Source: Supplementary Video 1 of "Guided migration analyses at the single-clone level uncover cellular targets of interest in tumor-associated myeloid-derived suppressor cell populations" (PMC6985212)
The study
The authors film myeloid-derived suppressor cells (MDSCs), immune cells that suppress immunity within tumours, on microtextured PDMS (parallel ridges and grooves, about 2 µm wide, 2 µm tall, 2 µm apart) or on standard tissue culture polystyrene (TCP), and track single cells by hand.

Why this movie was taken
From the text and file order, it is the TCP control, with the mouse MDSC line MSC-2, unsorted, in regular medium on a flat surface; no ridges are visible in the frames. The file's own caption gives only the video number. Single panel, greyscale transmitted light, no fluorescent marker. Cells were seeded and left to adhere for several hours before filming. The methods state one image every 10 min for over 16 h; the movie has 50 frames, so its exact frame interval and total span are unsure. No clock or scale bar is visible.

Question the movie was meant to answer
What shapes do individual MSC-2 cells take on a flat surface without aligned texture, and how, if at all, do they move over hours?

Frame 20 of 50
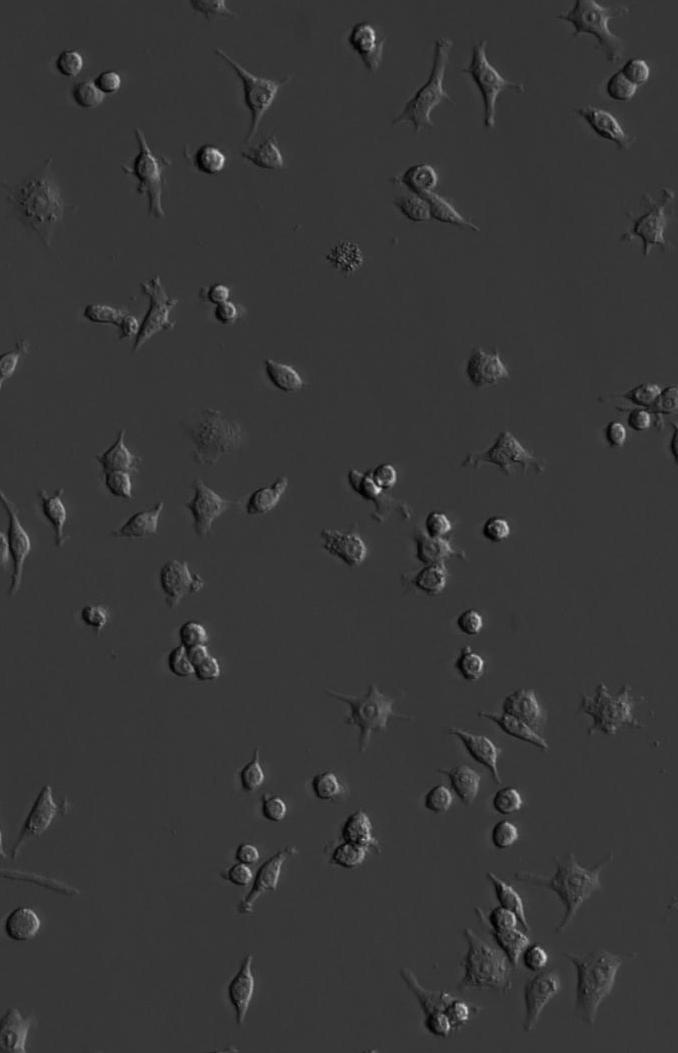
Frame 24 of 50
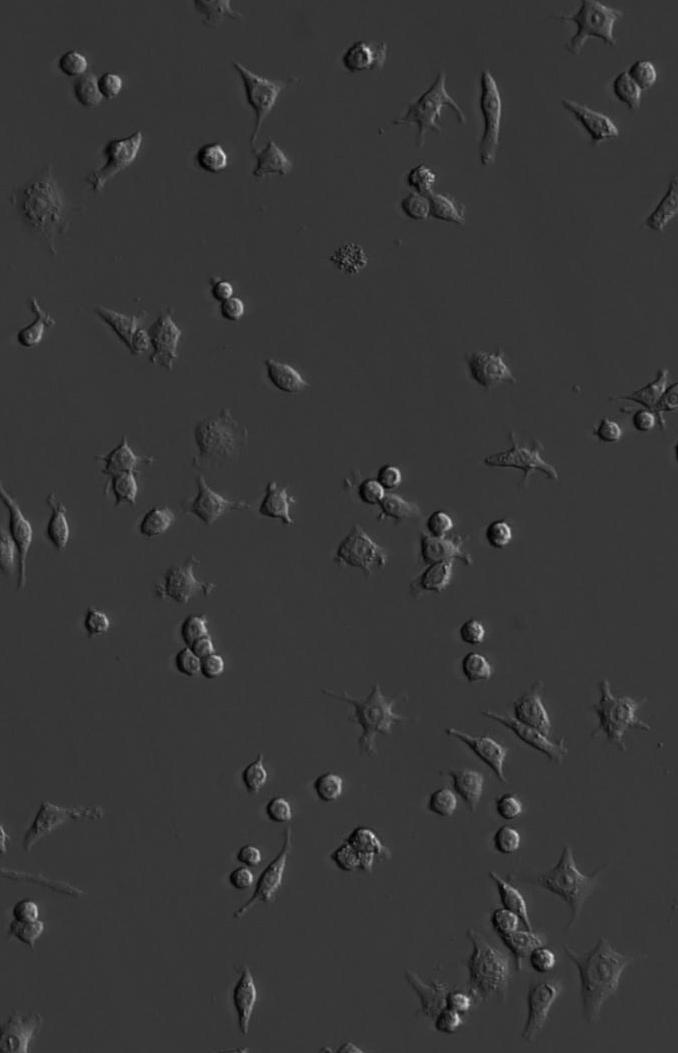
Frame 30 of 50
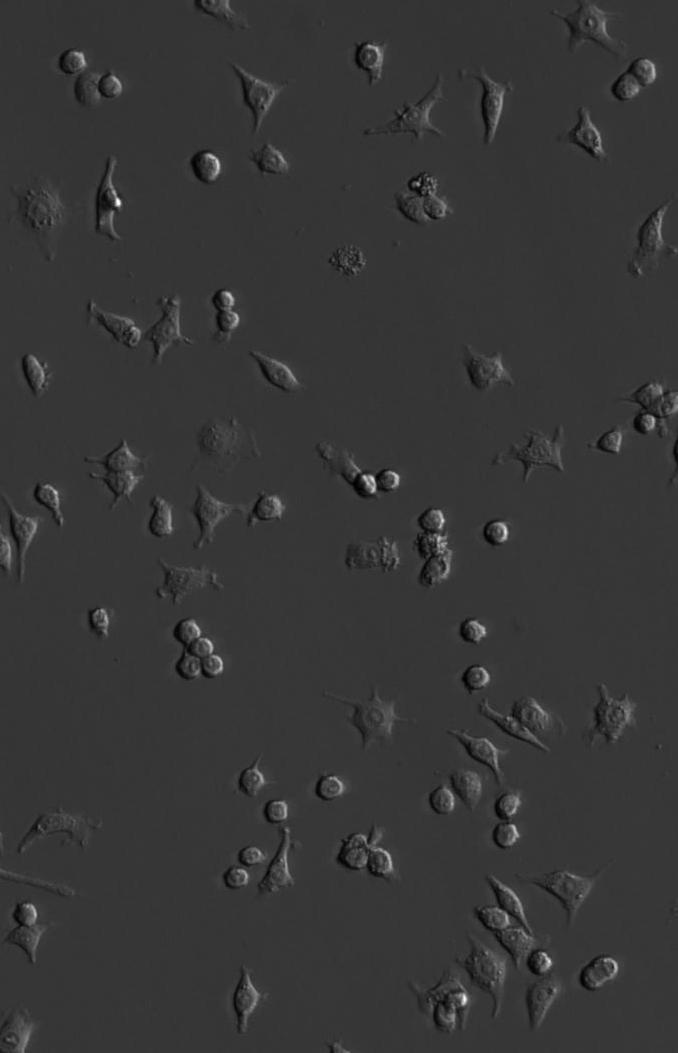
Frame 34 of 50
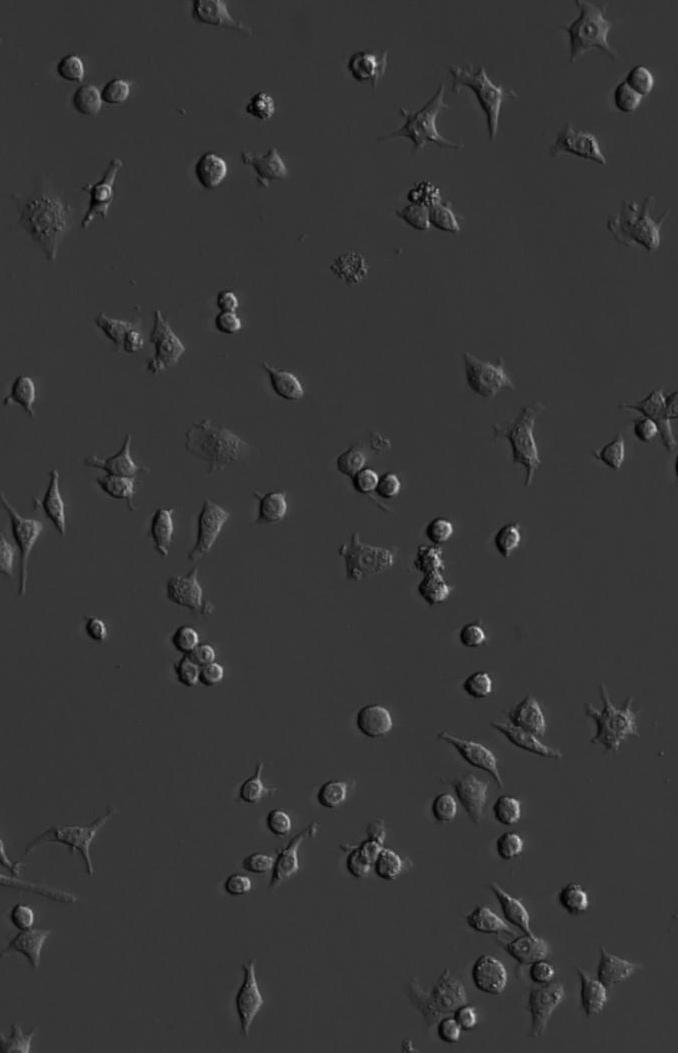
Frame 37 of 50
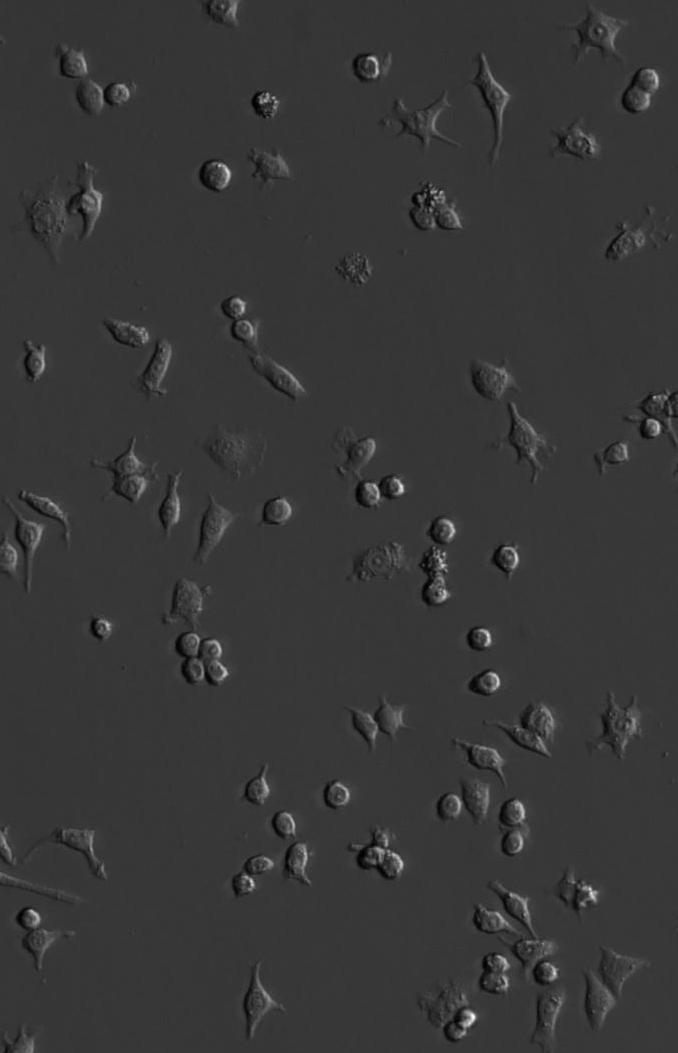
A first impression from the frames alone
Sister cells often re-adhere unequally: one spreads at once, the other stays round for many frames. Seen: in at least four divisions one daughter flattens and extends points within a frame or a few, while its touching sister stays tall. At lower left the lag lasts at least ten frames. The daughters of the central star spread together in place, so slow spreading is not a general feature of this surface. Established: adherent cells usually respread after mitosis guided by retained retraction fibres and adhesion remnants. Inference: one daughter may inherit more of the mother's adhesion footprint, or may sit partly on its sister. If common, asymmetric division could continuously produce the round/spread mixture that a migration study would treat as two cell types.

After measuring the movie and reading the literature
Sister cells sometimes spread unequally after dividing
In 4 of 9 divisions in this one film, one daughter cell flattened at once while its sister stayed round for 4 to more than 26 frames; in 2 of those 4 the round sister clearly starts on top of the other, which suggests, but does not prove, that the cell divided at a tilt, as already described in cells driven by the Ras cancer gene.

The tests that would decide the cause (side-view imaging of division, an adhesion marker) cannot be run on this film, and the one indirect test of tilt fell short of significance. So what follows separates what is seen from what is guessed.

When an adherent cell divides it rounds up, splits, and both daughters normally flatten again. The first reader noticed that in this film of mouse suppressor cells on flat plastic one daughter often flattens while its sister stays round. In 4 of 9 divisions that is what happens: the lag is at least 26 frames at lower left, about 12-15 in the lower-right star, at least 6 right of centre, and about 4 at upper left. In 3 of 9 both spread, one of them borderline, and in 2 of 9 both stay round. Image contrast, a rough stand-in for height, is 2.0-5.2 times higher in the tall sister two frames after division, against 1.25-1.55 in pairs that spread; measurement error makes the lower-left pair overlap a spread pair at that time, though not later. One named example, the division at frame 30, is symmetric.

The number is not surprising. Random pairing of ten spread and eight round daughters gives 4.7 unequal pairs of nine; four were seen. The film therefore gives no sign that sisters differ more than unrelated daughters, though nine divisions could not reveal a modest effect.

On cause, the reader proposed unequal inheritance of adhesion, with one sister lying on the other as the alternative. In 2 of 4 unequal pairs the round sister clearly lies over the flat one, and in a third it overlaps briefly. Sister centres start closer in unequal pairs (13-18 against 20-24 pixels), but p is 0.057, read by hand. Two cases go against tilt: the lower-left pair looks side by side yet lags longest, and one close-set pair stays round in both sisters. Tilt leads at about even odds; adhesion inheritance is untested.

Two slow sisters later spread or elongate, against a fixed difference in type. That division supplies the culture's round/spread mixture is unshown. The textured movies were too crowded and thinly sampled to test repetition.

The source paper's three figures, supplement and passages read do not report division. The phenomenon is known: oncogenic Ras in MCF10A cells tilts the spindle and gives unequal respreading in 37% of divisions, reversed by MEK inhibition; spindle tilt with adhesion is known in HeLa. What remains new is only its sighting in MSC-2 cells, not found in the searches made.

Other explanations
1. Independent daughter variability, about 30%. Random pairing of the 10 spread and 8 round daughters gives 4.7 discordant of 9; 4 seen (P of at least 4 = 0.88). Excluding round-mother D8, 4.0 of 8 expected, 4 seen. This meets the reader's own refutation test in simple form, though power is low. Against: it does not explain the early overlap in D3 and D6.
2. Unequal inheritance of adhesion footprint (the reader's idea), about 15%. For: D1, planar in appearance, and D7 after f45. Against: nothing direct; no adhesion marker, and retraction fibres are not resolved well enough to score.
3. Inherited cell-type difference, about 3%. Against: D3's and D7's round sisters later spread or elongate; D1's and D6's do not within the film.
4. Dying sister, about 2%. Against: round sisters stay smooth, while dying cells here turn granular.

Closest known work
Nearest: PMC7614879 (opened), Ganguli et al. 2023, MCF10A with inducible HRasV12. Same: bright-field films in which sisters respread at different rates (area ratio at least 2 in 37% of Ras divisions; below 2 in 97.5% of controls); spindles tilt over 30 degrees with an apical daughter; asymmetry resolves in interphase; reversed by MEK inhibition. Differs: human epithelial cells, defined oncogene, spindle imaging. What is left as new here: only that unequal respreading is seen in the MSC-2 myeloid line, 4 of 9 divisions in one film.
PMC4949487 (opened), Taneja et al. 2016, HeLa: mitotic focal adhesions control furrow shape and spindle tilt. No long respreading lag in the passages read.
PMC7758162 (abstract only): IP3-receptor loss and spindle misalignment to the substratum.
PMC3954838 (abstract only): adhesive geometry and asymmetric T-cell division.
PMC5548895 (opened): MSC-2 line; nothing on division in passages found.

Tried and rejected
- Lower right f30 as asymmetric: rejected, both flatten by f32.
- Excess sister asymmetry over chance pairing: not found.
- Separation at cytokinesis as a proof of tilt: not significant (p=0.057), and D9 goes against it.
- Contrast ratio alone as classifier: rejected, flat pair D2 reaches 1.97 at +5.
- One background patch and one round reference cell discarded.
- First zoom strips missed D3 and D9; redone.
- Other movies: stripe-filtered, too crowded and thinly sampled for a control.
- Not done: blinded rescoring, adhesion or tilt measurement, lag comparison with unrelated cells of the same post-mitotic age beyond the pairing test.

